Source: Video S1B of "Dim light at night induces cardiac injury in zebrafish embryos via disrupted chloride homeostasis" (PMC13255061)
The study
The authors keep zebrafish embryos under dim light at night (dLAN) and examine the heart and circulation. From 6 h post-fertilization, for 72 h, dLAN embryos get 14 h standard light, 6 h of 2.25 lux white light, then 4 h of darkness each day; controls get 14 h light and 10 h dark.

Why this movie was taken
It belongs to a control and dLAN pair recording blood circulation in living embryos. By file order this should be the dLAN embryo, but no label in the frames confirms the condition. The line is Tg(gata1:DsRed), in which red blood cells carry the red fluorescent protein DsRed; the heart muscle is not labelled. According to the methods, embryos are unanaesthetised, held in 1% low-melting agarose, and filmed by fluorescence microscopy as continuous videos of at least 5 s over the heart region and the caudal vein. Single panel, red on black. No clock or scale bar is visible in the frames shown; frame interval and scale are not stated.

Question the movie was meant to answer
How do red blood cells move through the heart region and vessels of an embryo kept under this lighting?

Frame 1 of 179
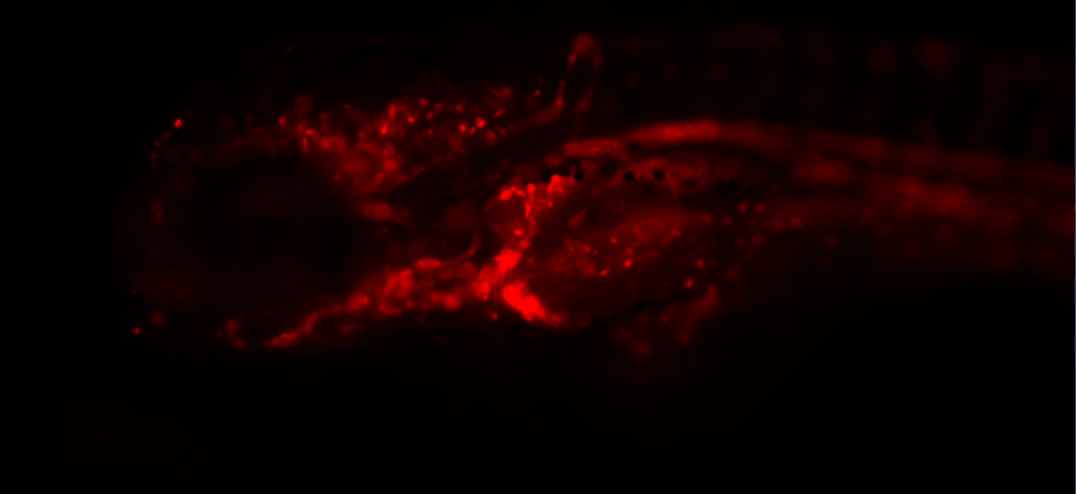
This is the closed circulation of a zebrafish larva about three days old (roughly 78 h if filmed as the lighting schedule ends). Gata1-driven DsRed marks the red blood cells, so vessels and heart chambers appear only where those cells fill them; the heart wall is unlabelled. Normally, veins return blood through the common cardinal veins to the sinus venosus and atrium, the ventricle ejects it through the outflow tract and ventral aorta, and the pharyngeal arch arteries pass it to the head and dorsal aorta. The movie asks whether this pump and its vessels carry cells normally in what is probably the dLAN embryo.

Red cells already occupy the whole circuit. They are most concentrated behind and below the eye, in a branching, densely packed stream that is probably the common cardinal vein reaching the heart's inflow. Cells ahead of it, under the jaw, probably lie in the heart and outflow region. Single cells are resolved in the head vessels above and behind the eye, whereas the large axial vessels of the trunk form continuous bands, through crowding, motion or defocus. The dense inflow could be ordinary venous filling, or blood backing up; one frame shows neither beat nor flow.

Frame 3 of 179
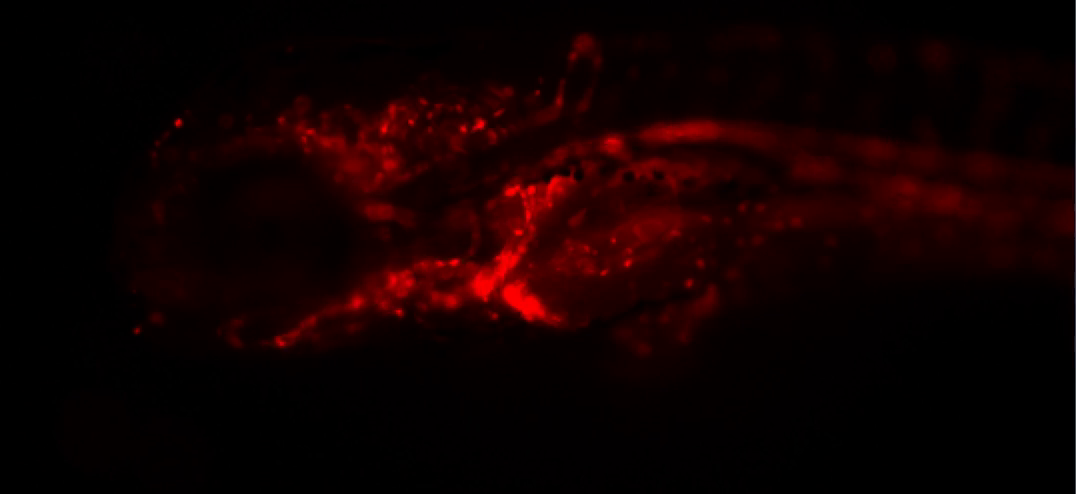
Venous blood is advancing toward the heart: the densest part of the red-cell column in the probable common cardinal vein shifts from partway down the vessel to its ventral end beside the heart region. Cells in the upper part barely rearrange, so the movement shows mainly in the lower stream. This fits cells draining into the sinus venosus or atrium as it fills, and argues against complete stasis at the inflow. With the heart wall unlabelled, however, three frames cannot show which chamber is filling or contracting.

The adjacent dense pool on the front of the yolk keeps its place and shape; it could be constantly replenished or slow-moving. In the trunk's upper axial vessel, probably the dorsal aorta, cell-rich patches redistribute, perhaps tailward, but individual cells cannot be followed. Under the jaw, small cell groups also rearrange, whereas several bright spots above the eye and over the yolk or gut region stay put, the latter perhaps not circulating cells at all.

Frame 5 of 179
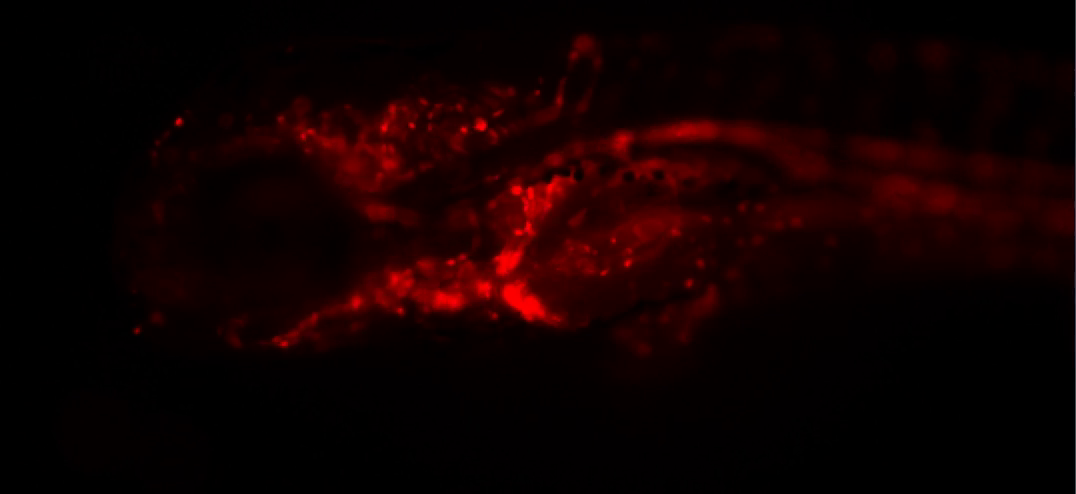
The heart is taking up a bolus of red cells and carrying it forward. The packed ventral end of the cell column, which had reached the heart's inflow, separates from the vein and moves headward beneath the jaw, then spreads into smaller clumps as it goes. The stream in the probable common cardinal vein now ends short of that point, leaving a cell-poor gap. A cohesive group leaving while the cells behind it hold back fits a pumped step: probably the atrium filled and is now passing blood toward the ventricle, with inflow briefly checked. Because the chamber walls are unlabelled, the bolus could instead still be entering the atrium, and a full beat has yet to be seen.

The pool on the front of the yolk does not visibly drain with the bolus, so its contribution to inflow remains unclear. Near the front of the probable dorsal aorta, a cell-rich clump edges tailward, a much smaller displacement than that in the heart region.

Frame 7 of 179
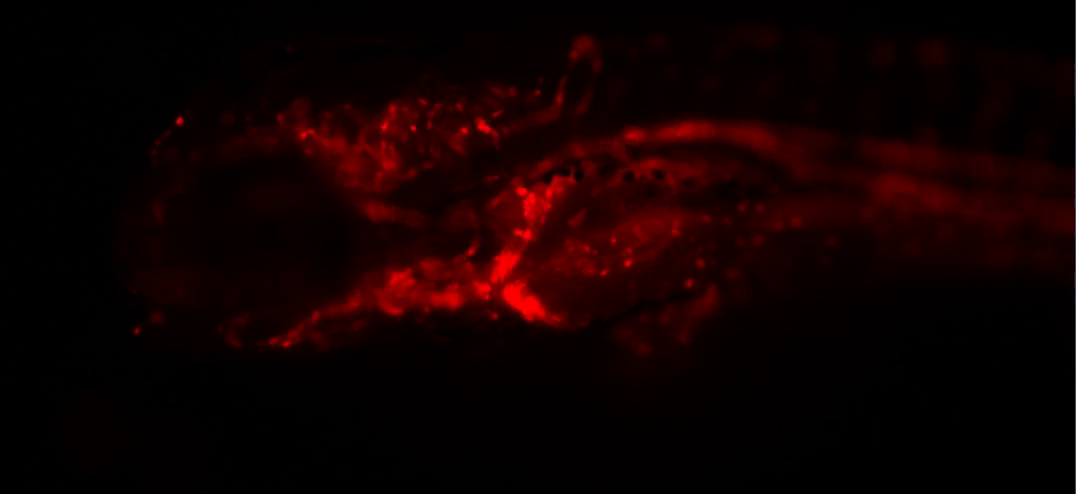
Venous filling of the heart is resuming while some blood leaves by an arterial route, as expected when the atrium refills during ventricular ejection. In the probable common cardinal vein, the packed cell column advances again and nearly closes the gap at the heart's inflow. Its lower part looks streaked, so cells slide along the vessel there, while those higher up rearrange less.

Just above the heart region, two or three cells move dorsally into a thin curved vessel, probably a pharyngeal arch artery, and merge into a short streak. The clump at the front of the probable dorsal aorta also slides tailward into the bright band ahead of it. Together these suggest a pressure pulse reaching the arteries, though the unlabelled ventricle cannot be seen contracting.

Behind the eye, a compact bright group stretches into a streak, so at least some head cells are moving. The pool on the yolk still keeps its shape.

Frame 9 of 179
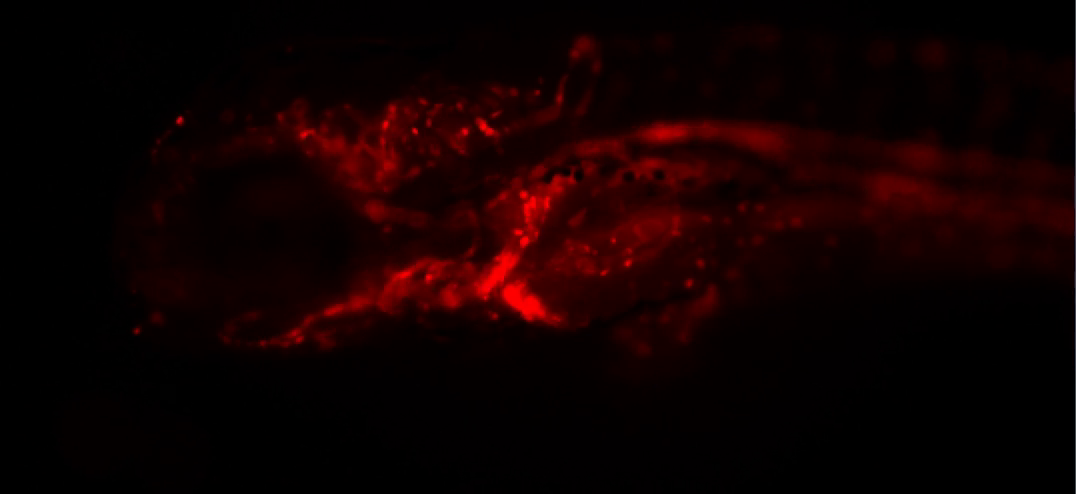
Blood is entering the heart while an arterial pulse runs forward and back, consistent with atrial filling during ventricular ejection. The packed cell column in the probable common cardinal vein now crosses the remaining gap and meets the heart region. Higher in the vein, the crowded group loosens into separate cells and several shift ventrally, so the upper stream is feeding the inflow too.

Beneath the jaw, the rounded clumps are drawn out into streaks, and cells more clearly outline a narrow loop near the jaw tip, probably arteries supplied from the outflow region. The short streak in the probable arch artery fades into a dim curve reaching farther dorsally, as if its cells have moved on and thinned out. The leading clump in the probable dorsal aorta slides farther tailward, strengthening the case for pulsatile arterial flow. Ejection remains an inference without a visible ventricular wall.

The pool on the yolk and most head cells barely change, so motion differs greatly between vessels.

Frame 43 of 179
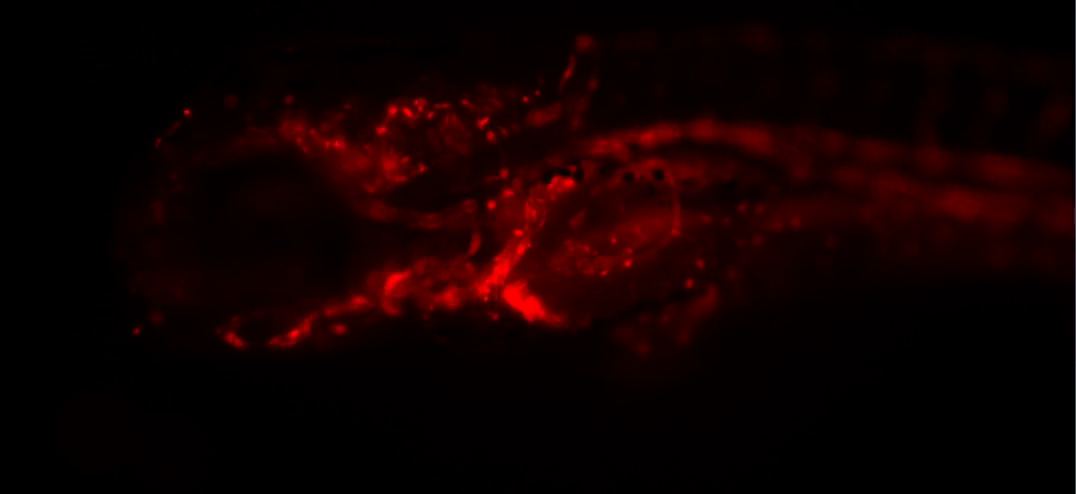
The heart keeps pumping in discrete beats, and the order of events now supports chamber-to-chamber transfer. Packed venous cells reach the inflow, then a bolus breaks away abruptly and slides forward beneath the jaw while the vein refills behind it. About three to four frames later it has become a crescent farther forward, as cells streak toward the jaw tip and reappear in the probable arch artery. This delay between the bolus leaving the inflow and arterial filling fits ventricular filling, then ejection. It makes a bolus still entering the atrium less likely, although the walls remain unlabelled. One beat spans roughly eight frames, but without a frame interval this gives no heart rate.

Over about four beats, the upper part of the probable common cardinal vein has become less crowded, and head cells now trace an arc, perhaps around the otic vesicle, so both populations turn over. In the trunk, cell-rich patches drift tailward in the upper vessel and headward in the lower one, identifying them as probable dorsal aorta and posterior cardinal vein. The pool on the front of the yolk keeps its internal texture as well as its shape, while the crowded vein beside it reshuffles, so its cells are probably not moving on. Several spots over the yolk or gut region remain fixed, strengthening the case that they are not freely circulating cells.

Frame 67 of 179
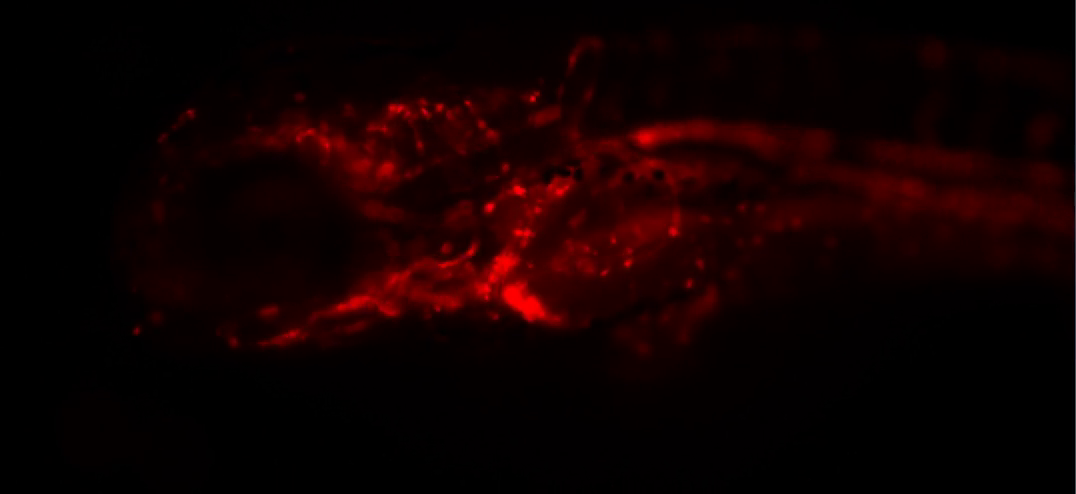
The heart is still moving blood in one-way steps about three beats after frame 43, with no sign that flow is failing. Within one beat, packed venous cells collect at the inflow while cells beneath the jaw stretch forward. A bright bolus then breaks into the heart region abruptly and spreads headward over the next few frames. Cells next rise along the upper edge of this region into a streak in the probable arch artery, again fitting filling before ejection. An especially cell-rich plug passed up this artery near frame 54, so arterial cell load also varies between beats.

The supply varies around this steady rhythm. The probable common cardinal vein has loosened from a near-continuous column into separate cells above a packed lower end, while bright cells collect just in front of its upper part. Inflow is therefore probably uneven in red-cell content rather than backing up.

Around the probable otic vesicle, cells have rearranged again, and one draws into a short streak during the beat, so blood flows there too. The pool on the yolk remains unchanged, still without the turnover seen in the vein.

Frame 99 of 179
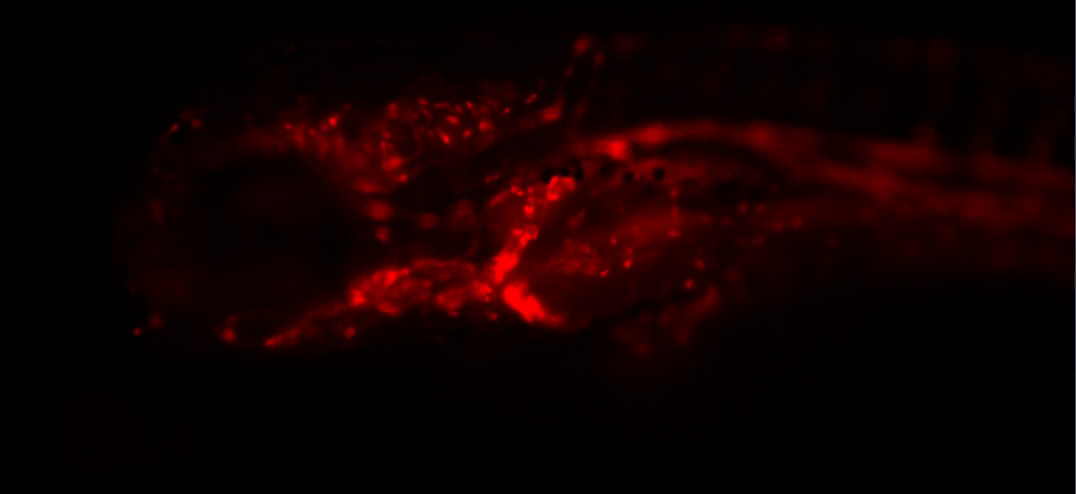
The heart is still beating in the same one-way sequence, and the overlap of its phases is now clearer. As cells rise into the probable arch artery and shift dorsally as a short plug, venous cells pack into a rounded mass at the inflow. The mass is then driven headward abruptly, within about one frame, and spreads while the vein refills more slowly behind it. Arterial filling overlapping inflow loading fits ventricular ejection during atrial filling, followed by rapid atrial emptying. The beat still takes roughly eight frames, with no obvious slowing.

The boluses around frames 73–81 were dimmer than those before them, probably because the loosened vein delivered fewer cells. Supply has since recovered: the probable common cardinal vein is again more continuously filled. Cells at its upper front edge arc into it and move toward the heart, so they probably mark a tributary draining the head.

Around the probable otic vesicle, cells shift only slightly within a beat yet have rearranged since frame 67, suggesting slow, weakly pulsatile flow. The yolk pool remains unchanged.

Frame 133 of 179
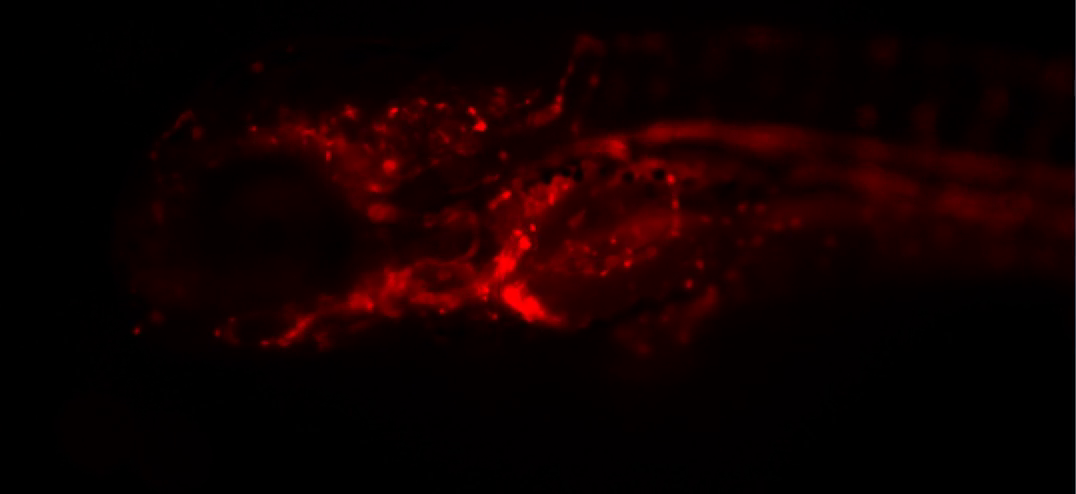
The heart is still delivering blood in the same one-way order, with no sign of failing inflow. Venous cells join the inflow as a streaked column, a bolus separates and passes beneath the jaw, and it then thins along the lower heart region as the arch artery curve brightens and the vein refills. The loading-to-reloading cycle still takes about eight frames, although near-identical neighbouring frames make the length of each phase uncertain. Boluses from about frame 113 to 129 look denser than earlier ones, consistent with the fuller vein.

Cell supply to smaller vessels has shifted since frame 99. Red cells now outline the probable otic vesicle more clearly, and at its rear a short streak draws up into a bright spot at a bend during the beat, so blood moves there slowly. Over the yolk or gut region, a file of cells has travelled tailward from beside the cardinal vein and turned dorsally at the back of the loop. This is a perfused vessel, perhaps of the pectoral fin or gut. The fixed spots nearby have not moved with it, so they are probably not circulating cells. The pool on the front of the yolk still shows no turnover.

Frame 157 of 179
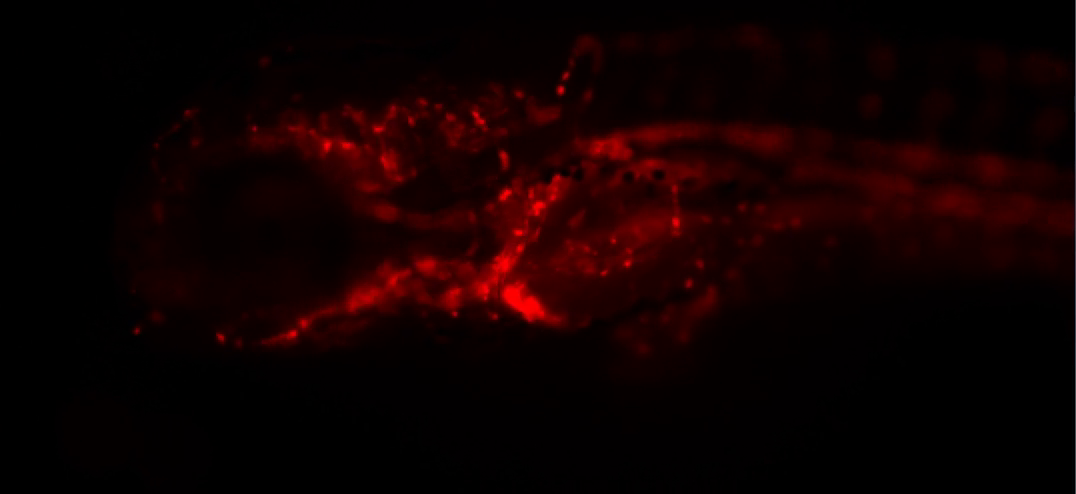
The heart still completes the same one-way beat in about eight frames, so the pump shows no visible failure late in the recording. Venous cells load the inflow as a streaked column, pack into a rounded mass, and are then cast abruptly headward into a crescent while the vein refills behind them. As the crescent spreads, the arch artery curve reappears and meets, in projection, a band running back from behind the eye. Cells in that band move away from the eye toward the cardinal vein, against the direction expected if the arch artery fed the head through it. The band is therefore probably a head vein, such as the primary head sinus, overlapping the artery.

The smaller head vessels carry cells much more slowly. Behind the probable otic vesicle, an elongated cell creeps ventrally toward the cardinal vein throughout the beat, fitting weakly pulsatile venous drainage. In the looped vessel farther back, a streak has given way to spaced cells that edge dorsally up its front limb, so supply there is sparse but moving.

The file over the yolk or gut keeps advancing dorsally around its loop, so that vessel stays perfused. The front yolk pool remains unchanged.

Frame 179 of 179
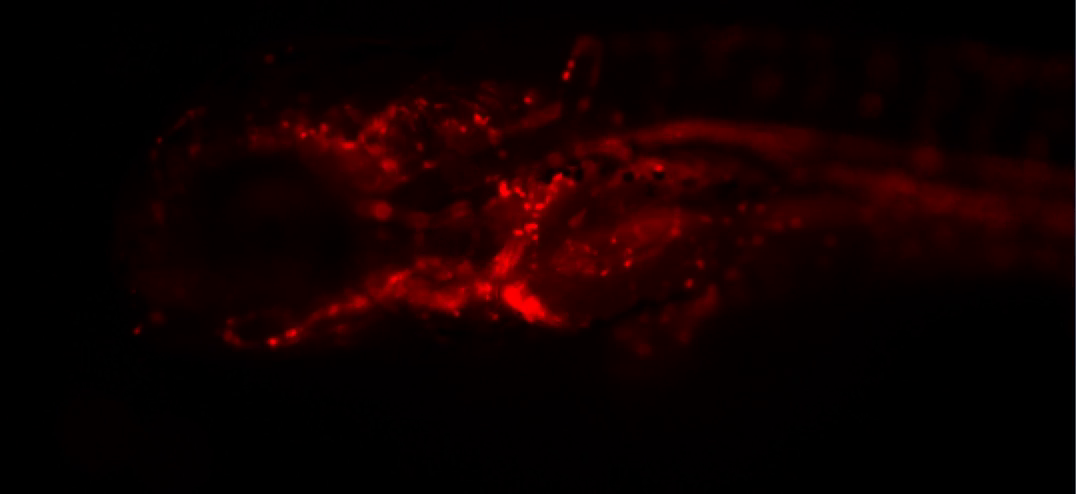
The heart ends the recording as it began, loading and passing blood forward in one-way beats of about eight frames. While the crescent beneath the jaw stretches headward and the arch artery curve shows, venous cells gather at the inflow. They pack over several frames, then break headward in about one frame, leaving a brief gap like the one the vein refilled a beat earlier.

In the small loop near the jaw tip, probably supplied from the outflow, cells run forward along the lower limb, round the tip and back, so they trace part of its outline. The upper cardinal vein carries separate cells above a streaked lower end. The elongated cell behind the probable otic vesicle has drained down to the cluster where this vessel meets the vein. That cluster barely moves for most of the beat, then loosens toward the vein, suggesting slow drainage.

The upright file over the yolk or gut has moved on around its loop, its last cells still advancing, so the vessel has emptied of red cells without visible arrest. The front yolk pool has not turned over and probably holds stationary red cells or other fluorescent material. This movie shows a working pump with uneven cell distribution; any lighting effect requires the control.

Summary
The heart drives blood through a closed circuit in one-way steps, made visible by DsRed red cells. In each beat, venous cells pack the lower end of the probable common cardinal vein, and a bolus breaks headward into the heart region (frames 3–5). As the vein refills, cells enter a probable arch artery and a clump slides along the probable dorsal aorta (frames 7–9). This order fits atrial filling during ventricular ejection, then rapid atrial emptying, although the chamber walls are unlabelled.

The sequence recurs throughout: 21 boluses peak between frames 5 and 170, on average 8.2 frames apart, with no clear slowing. Bolus brightness varies, and the vein alternates between packed and sparse filling. Trunk blood moves tailward in the upper vessel and headward in the lower one. A band behind the eye and the vessel behind the probable otic vesicle both drain toward the cardinal vein. Small head vessels turn over slowly, while a dense pool on the front of the yolk shows no turnover. Without a frame interval, no times in seconds can be given.

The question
In this embryo, red cells move from vein to heart to arteries in repeated pulses, with no arrest or sustained reversal in the main circuit. Frames 3–9 show one transfer, and frames 43, 99 and 179 show it repeating. Flow is strongly stepwise at the inflow and arch artery, and slower and smoother in the small head vessels.

The movie therefore answers partly. It gives flow directions and beat spacing in frames, but no heart rate, calibrated velocity or stroke volume; the tail's caudal vein lies outside the view. About 40 of the 179 frames repeat the one before and a few are blurred, so single-frame timings are approximate. In the companion movie, probably the control, trunk venous cells travel several times farther per beat, which suggests slow venous return here. With one embryo each and no labels, neither normality nor a lighting effect can be established.

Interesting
1. The heart-region pulses keep their spacing but vary in brightness, being weaker around frames 65–81 and stronger around 113–129. The red-cell load per beat probably varies with patchy venous supply, although variable contraction, focus or uneven frame sampling could contribute. Confidence is moderate. Filming gata1:DsRed with a myocardial reporter at high speed would separate cell load from stroke volume.

2. The pool on the front of the yolk keeps its shape and fine texture from frame 1 to 179, with little beat-linked flicker, unlike the equally crowded vein beside it. It is therefore probably stationary: trapped red cells, or fluorescence that is not circulating blood. Its brightest core is saturated, so slow exchange there cannot be excluded. No comparably large, bright pool lies on the yolk front in the companion movie. Photoconverting its cells, or adding an endothelial reporter and optical sectioning, would show which.

3. Small vessels fill unevenly, but flow through them continues. Cells run tailward and then dorsally around the loop over the yolk or gut at a fairly steady pace, so its emptier look by frame 179 reflects gaps between cells. The jaw loop, brightest around frames 42–50, also keeps passing cells. Chance partitioning of cells is the likeliest cause, and nothing indicates vessel closure. Confidence in the motion is good, but weak as to mechanism. A plasma tracer with longer filming would test it.

